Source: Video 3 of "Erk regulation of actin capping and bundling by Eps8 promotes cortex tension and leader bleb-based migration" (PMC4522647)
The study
The authors use live confocal imaging and atomic force microscopy on human A375 melanoma cells, which carry the B-Raf V600E mutation, to ask what Eps8, a protein that can both bundle and cap actin filaments, does in cells that bleb and are squeezed in a non-adhesive space.

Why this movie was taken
It is part of the basic description of Eps8 and actin in confined cells, with no knockdown or drug mentioned. One living A375 cell is held between uncoated glass and an agar pad. Green is Emerald-tagged mouse Eps8; red is FusionRed-F-tractin, a peptide that binds actin filaments; overlap looks yellow. It is a single panel, a spinning disk confocal section at the ventral plane (next to the glass). The authors call the single very large bleb a leader bleb; a narrow neck joins it to the rounded cell body. The printed clock runs from 0 to 600 s over 121 frames, so about 5 s apart. Scale bar 5 µm.

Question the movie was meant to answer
How are Eps8 and actin filaments arranged in the large bleb, and do they change or move over time, together or separately?

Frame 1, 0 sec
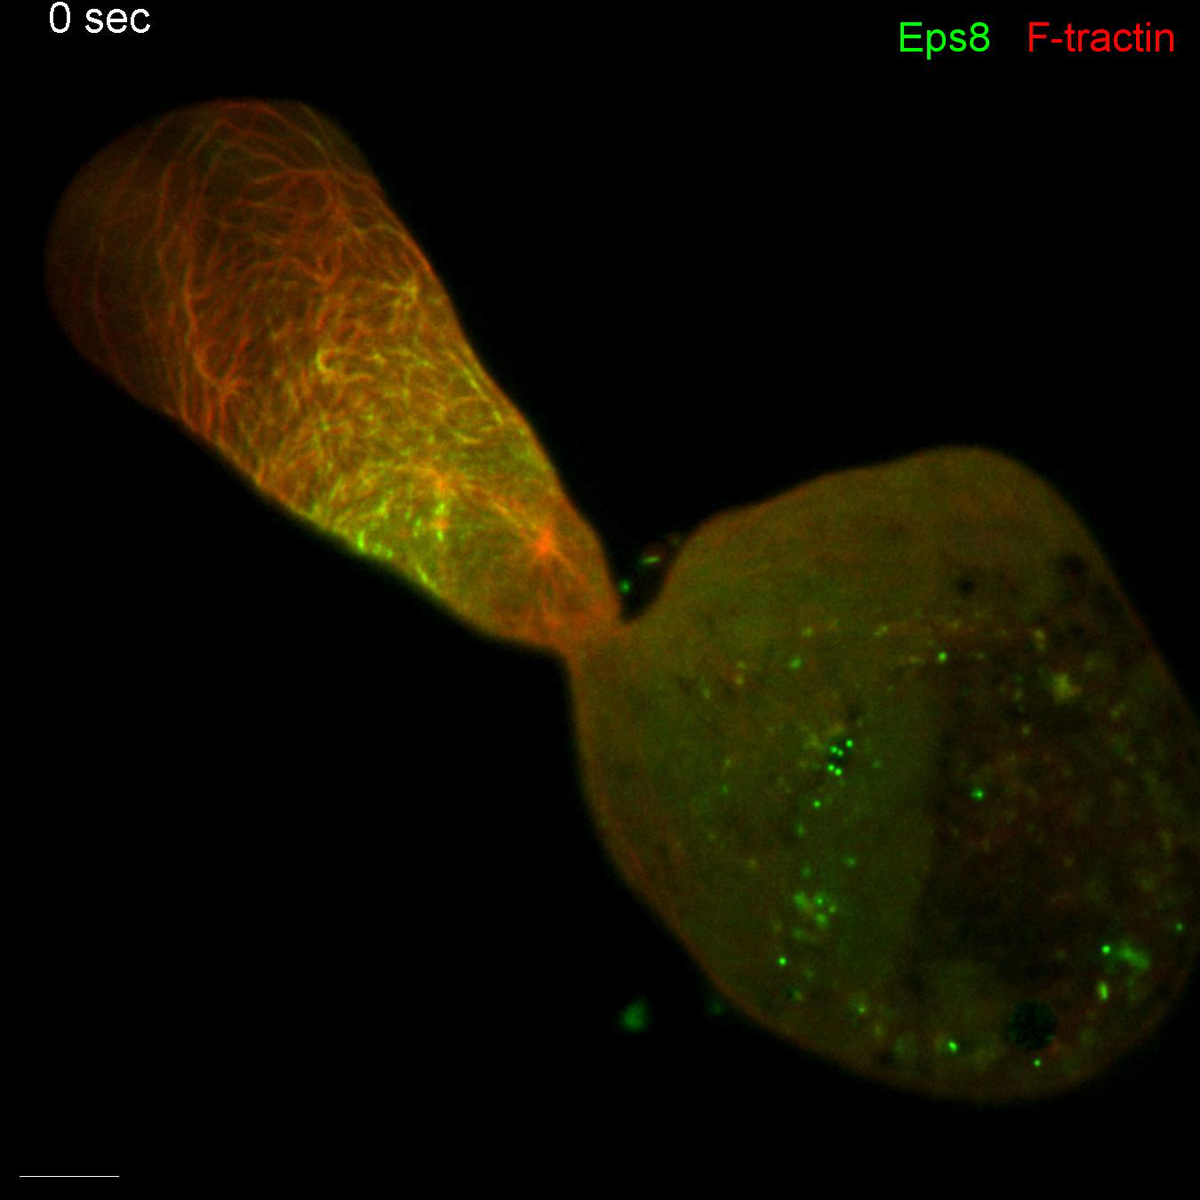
A confined melanoma cell has pushed one end out into a leader bleb, about 34 µm long and joined to the rounded body by a neck about 5 µm wide. In blebbing cells generally, myosin II squeezes the cortex, the thin actin layer under the membrane, and the resulting pressure drives cytoplasm outward where that layer is weak or detached. Actin then reassembles beneath the bulging membrane. In other work on leader blebs, this cortex flows from tip to neck, where myosin collects (PMC8253594). Eps8 could shape such a cortex by bundling filaments or by capping their barbed ends (PMC2879411); the movie asks whether it travels with the actin.

Here the bleb cortex is already graded along its length. The tip holds faint, sparse actin, consistent with young or thin cortex. Behind it lie long, curved bundles with relatively little Eps8, then a dense meshwork in the basal half where Eps8 is strongly enriched, much of it along filaments and in short, bright streaks. Close to the neck, actin gathers into a star-shaped focus that carries some Eps8, but little for its actin, probably a site of contraction; a second, more Eps8-rich focus lies upstream. The cell body shows mostly diffuse signal with a faint actin rim, plus Eps8 puncta that may be vesicles. One frame cannot show flow, so the gradient only suggests a direction.

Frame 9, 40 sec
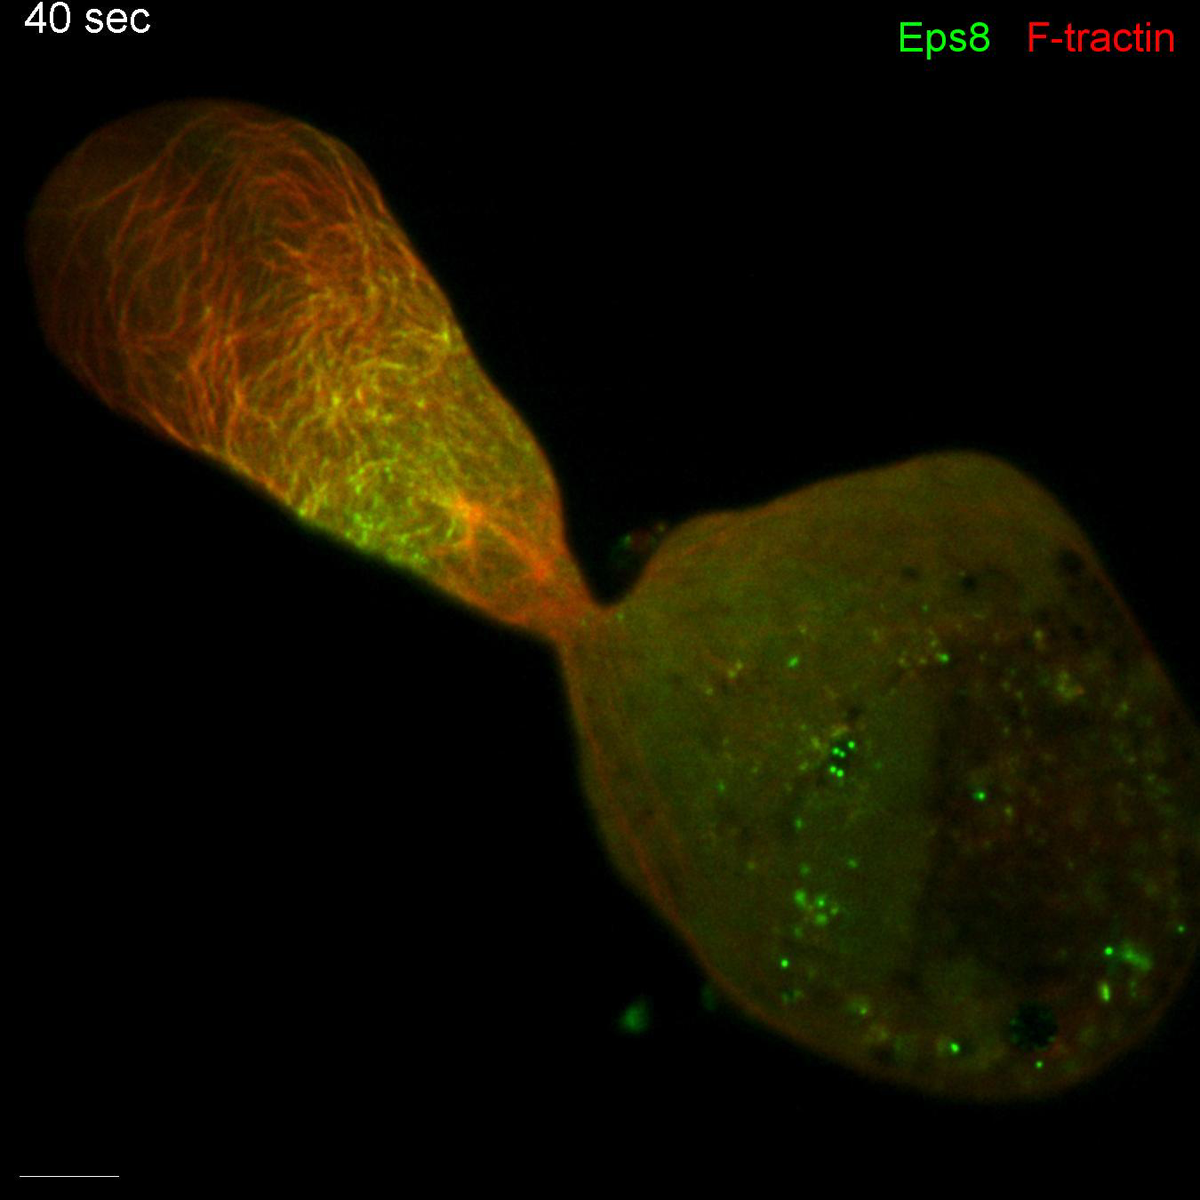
The leader bleb's cortex is now visibly flowing toward the neck, which supports the direction suggested by the gradient. From mid-bleb to tip, Eps8 and actin move together at about 4 µm/min: an Eps8-rich knot on one flank travels about 2.8 µm in 40 s, as expected if Eps8 is bound to the moving network. An actin focus in the basal half covers only about 2 µm (3 µm/min), and the network slows further beside the neck, while puncta in the body barely move. The cortex therefore converges at the base, yet actin does not simply pile up there, so filaments are probably being disassembled. The Eps8-enriched zone also stays mid-basal, so Eps8 probably loads onto arriving filaments and is partly lost before the neck.

The original star focus drifts neckward, dims and merges into a streak, leaving the following focus as the main convergence point. Contraction by myosin, which is unlabelled here, probably drives this gathering. The bleb base narrows from about 5 to 4 µm while the tip swells and advances about 1 µm, consistent with cytoplasm being squeezed forward. Actin strands also become clearer along the body's rim beside the neck, but their origin is unclear.

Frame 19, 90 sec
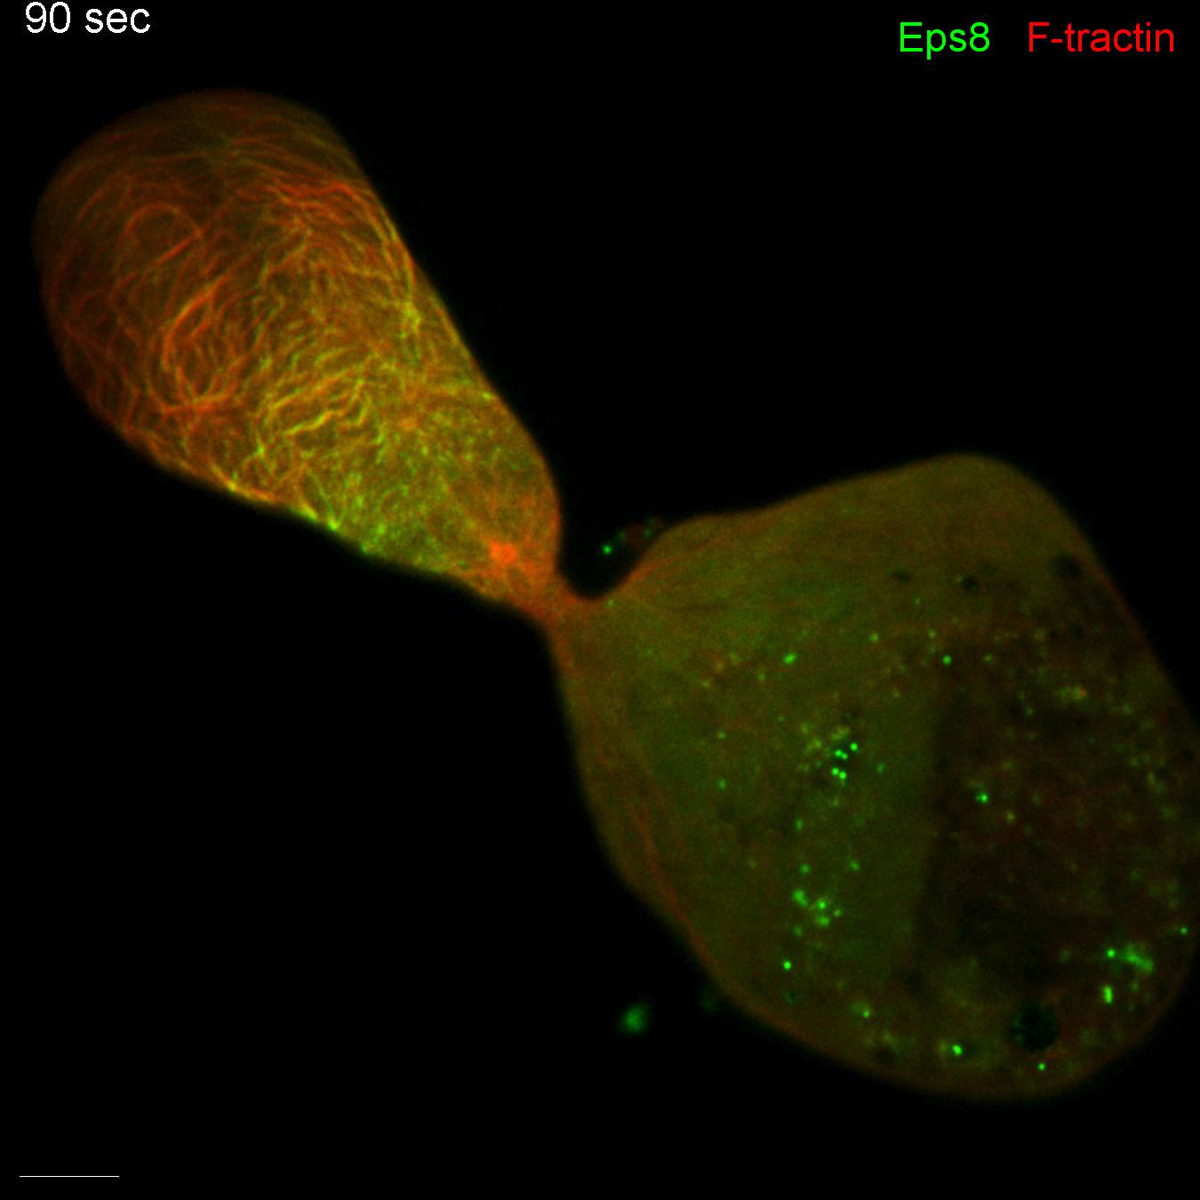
The bleb cortex keeps flowing toward the neck, slightly faster than before, and Eps8 and actin change differently along the way. The network moves at about 5 µm/min in the tip half but only about 3 µm/min near the base. The actin focus there moves 2-3 µm in 50 s, draws in its arms and condenses into a compact spot, as expected if myosin pulls filaments together. Its actin stays bright while its Eps8 falls by about a third, so Eps8 is lost from it faster than actin. A weaker focus is already forming upstream.

Mid-bleb, actin bundles become wavy and lie across the bleb's long axis, while bundles nearer the tip curl into arcs and loops. Compression of fast-arriving cortex against the slower, denser basal network could buckle them, though bundle sliding or twisting is also possible. Bundles arriving from the tip half carry more Eps8 than before, which supports loading during transport. The basal Eps8 patch meanwhile dims as its streaks move neckward at about 3 µm/min; body puncta stay bright, so bleaching alone is unlikely. Eps8 therefore probably exchanges on and off the moving network rather than riding it all the way to the neck.

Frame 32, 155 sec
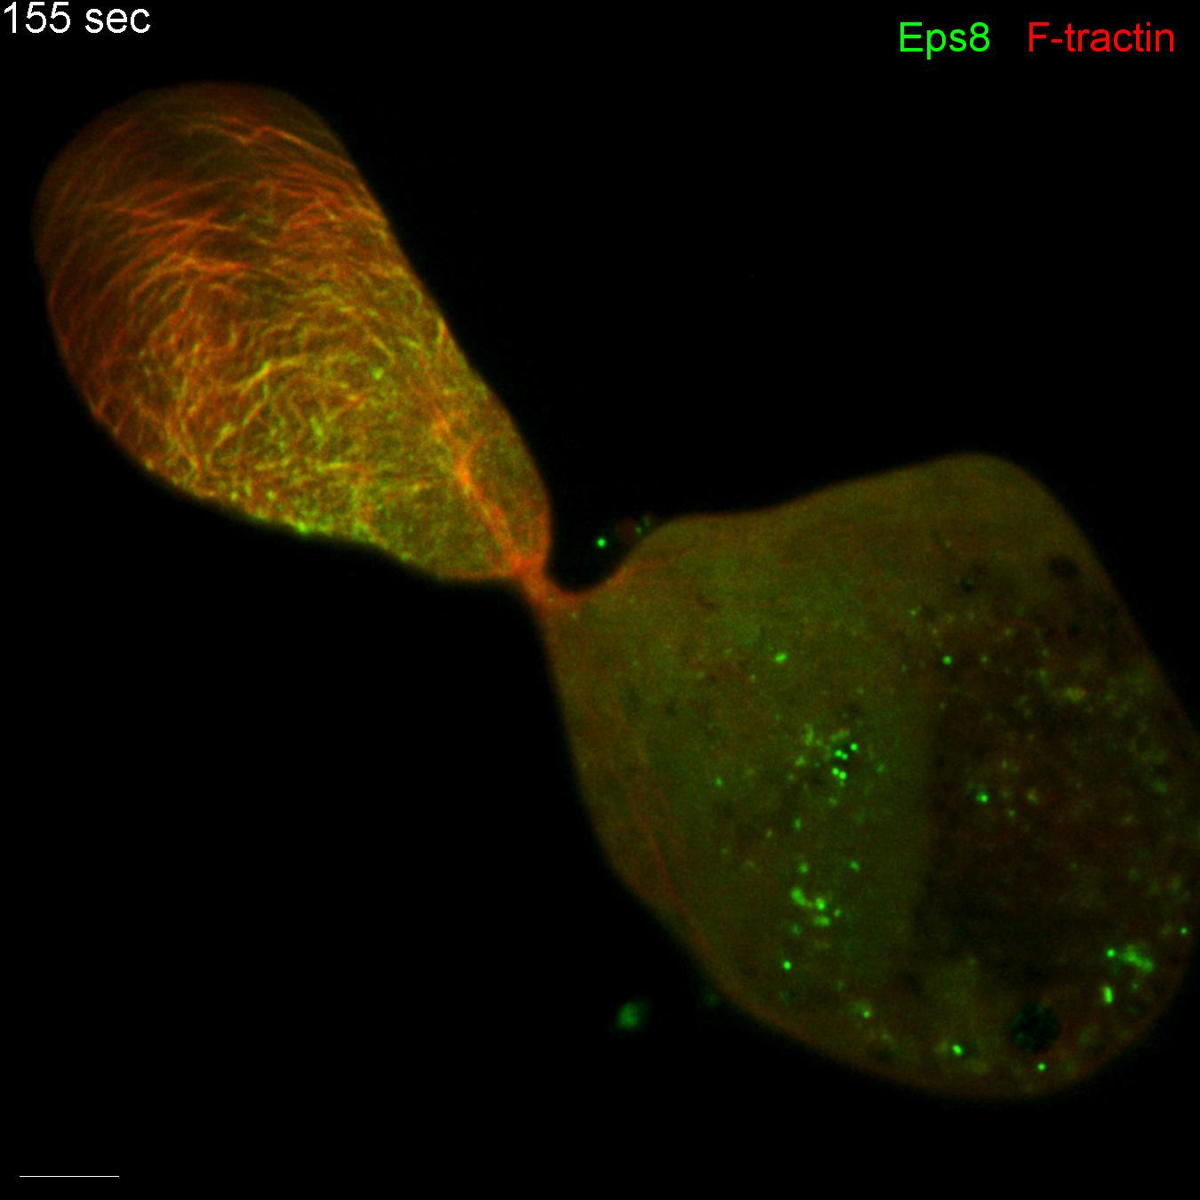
The network keeps flowing toward the neck at about 4.5 µm/min, and contraction near the base now reorganises from a point into a cable. The old actin focus slows to about 0.7 µm/min as it reaches the neck and merges with it. The upstream focus, already faint at 90 s, brightens along one flank by about 110 s while moving at about 3.5 µm/min, then draws out into a cable leading into the neck. Eps8 is present along this cable but is low for its actin. Myosin pulling filaments into line along the flow probably builds it, though convergent flow alone could align them.

An actin-rich arc, low in Eps8 at first, straightens and gains Eps8 while moving basally at about 4.5 µm/min: the clearest case so far of loading onto filaments in transit. Fresh, Eps8-poor bundles spread crosswise behind the tip, probably assembled there or swept from it. Beside the cable, the cortex keeps diffuse Eps8 but few distinct filaments, consistent with disassembly before the neck. The neck also narrows, from about 3 to 2.3 µm, perhaps squeezed by the arriving actin, while the bleb's length barely changes, so the flow does not depend on rapid growth.

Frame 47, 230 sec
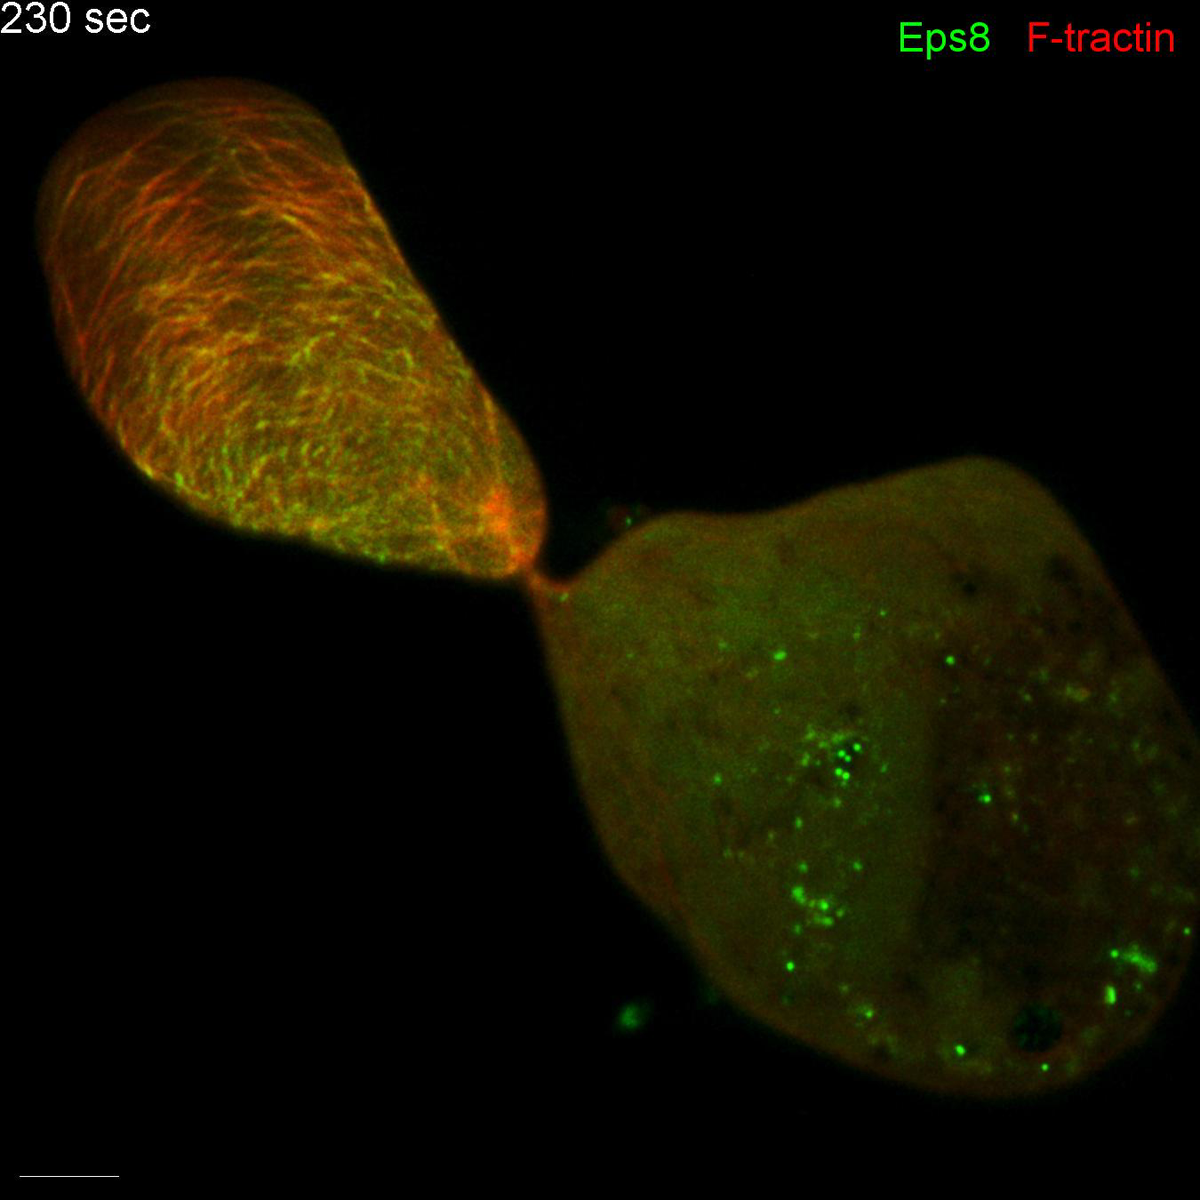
The flank cable proves transient: it shortens and condenses into a broad actin focus that travels toward the neck at roughly 3 µm/min. By about 190 s it has radiating arms, and by 230 s it sits within a few micrometres of the neck, with strands from both flanks converging on it. Foci have therefore formed and collapsed here repeatedly, which fits episodic contraction, probably by myosin II, gathering filaments faster than they disassemble, though convergent flow could contribute. As this focus nears the neck its Eps8 falls relative to its actin, as in the previous focus.

Upstream, crosswise bundles keep moving basally, but the flow begins to ease, from about 4.5 to 3.7 µm/min in mid-bleb, with both markers slowing together. The Eps8-rich zone stays in the mid-to-basal bleb but grows less distinct: Eps8 marks more bundles from mid-bleb toward the tip, as the strongest streaks along the basal flank dim. This again favours loading in transit and loss before the neck over permanent attachment.

The neck thins to about 2 µm while bleb length hardly changes. In the body, the actin strands beside the neck become less distinct, so they were not a lasting cable.

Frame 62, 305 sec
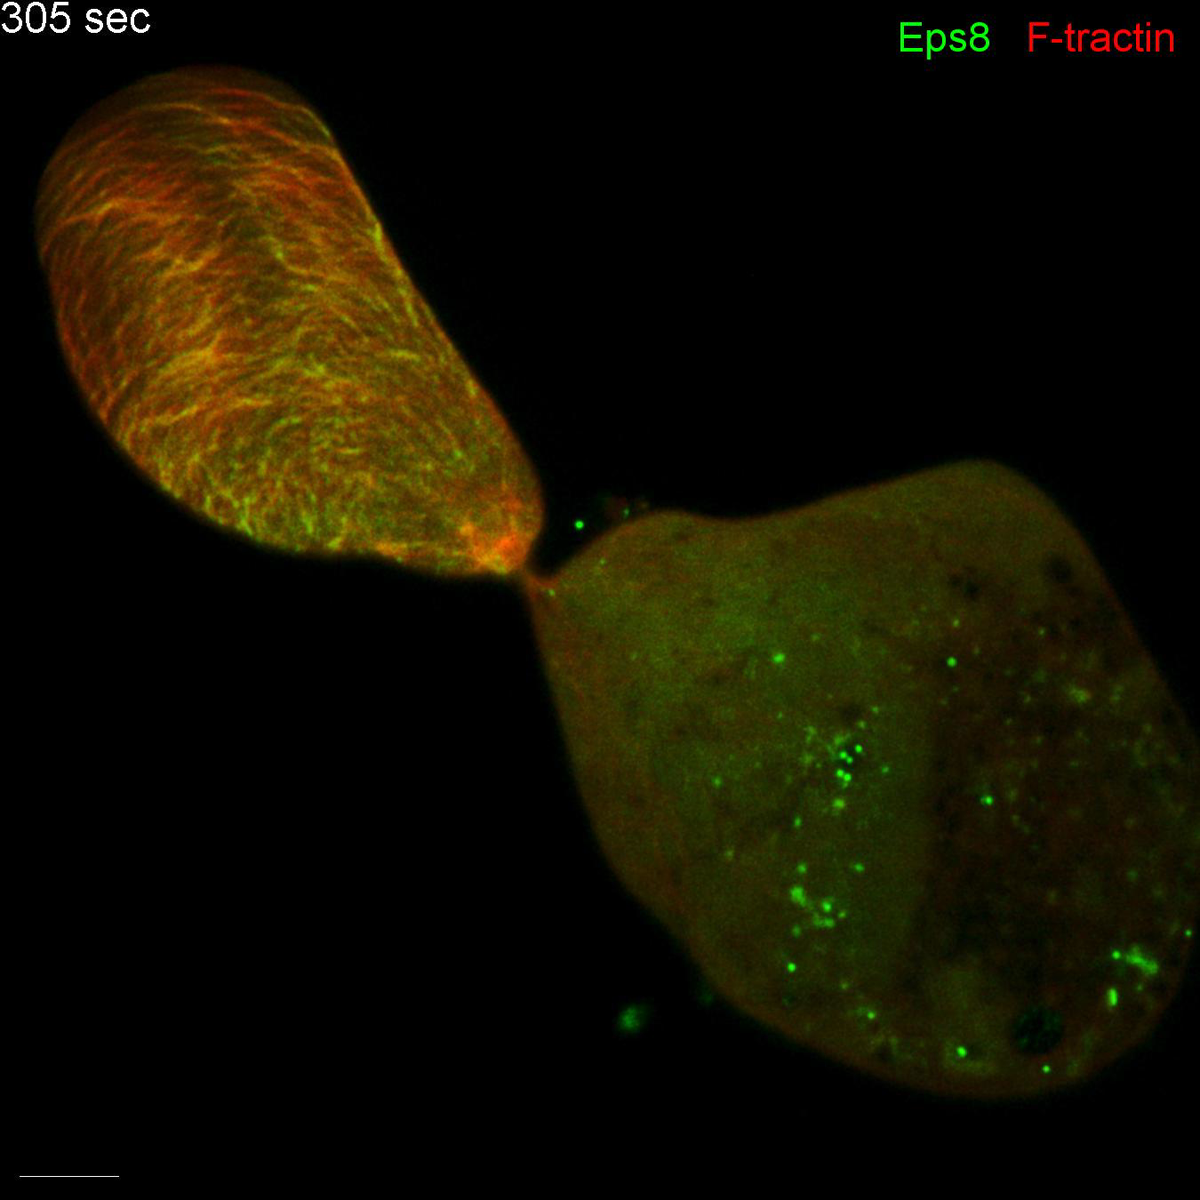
The leader bleb's cortical flow is now clearly slowing, from about 3.7 µm/min in mid-bleb at 230 s to about 2.5 µm/min, and Eps8 and actin slow together. Mid-bleb cortex has still travelled nearly 20 µm since the start, more than half the bleb's length, so most filaments originally in the basal half should have been replaced. Yet that half remains relatively Eps8-rich, which strengthens the case for Eps8 loading and loss along the flow. A small actin-rich spot on one basal flank shares the slowdown, from about 3.4 to 2.6 µm/min.

The actin focus slows to about 1.2 µm/min as it reaches the neck, spreading into a small web low in Eps8 for its actin before packing down again. Filaments probably jam there and disassemble about as fast as they arrive. No comparable focus forms upstream, so gathering is in a quieter phase; weaker myosin pulling could explain both this and the slower flow, but neither cause is labelled.

The outer third of the bleb fills with more actin, and Eps8 now marks some bundles there. A slower network may have longer to assemble and load Eps8 before it leaves the tip. The tip advances only about 0.3-0.6 µm, and the body scarcely changes.

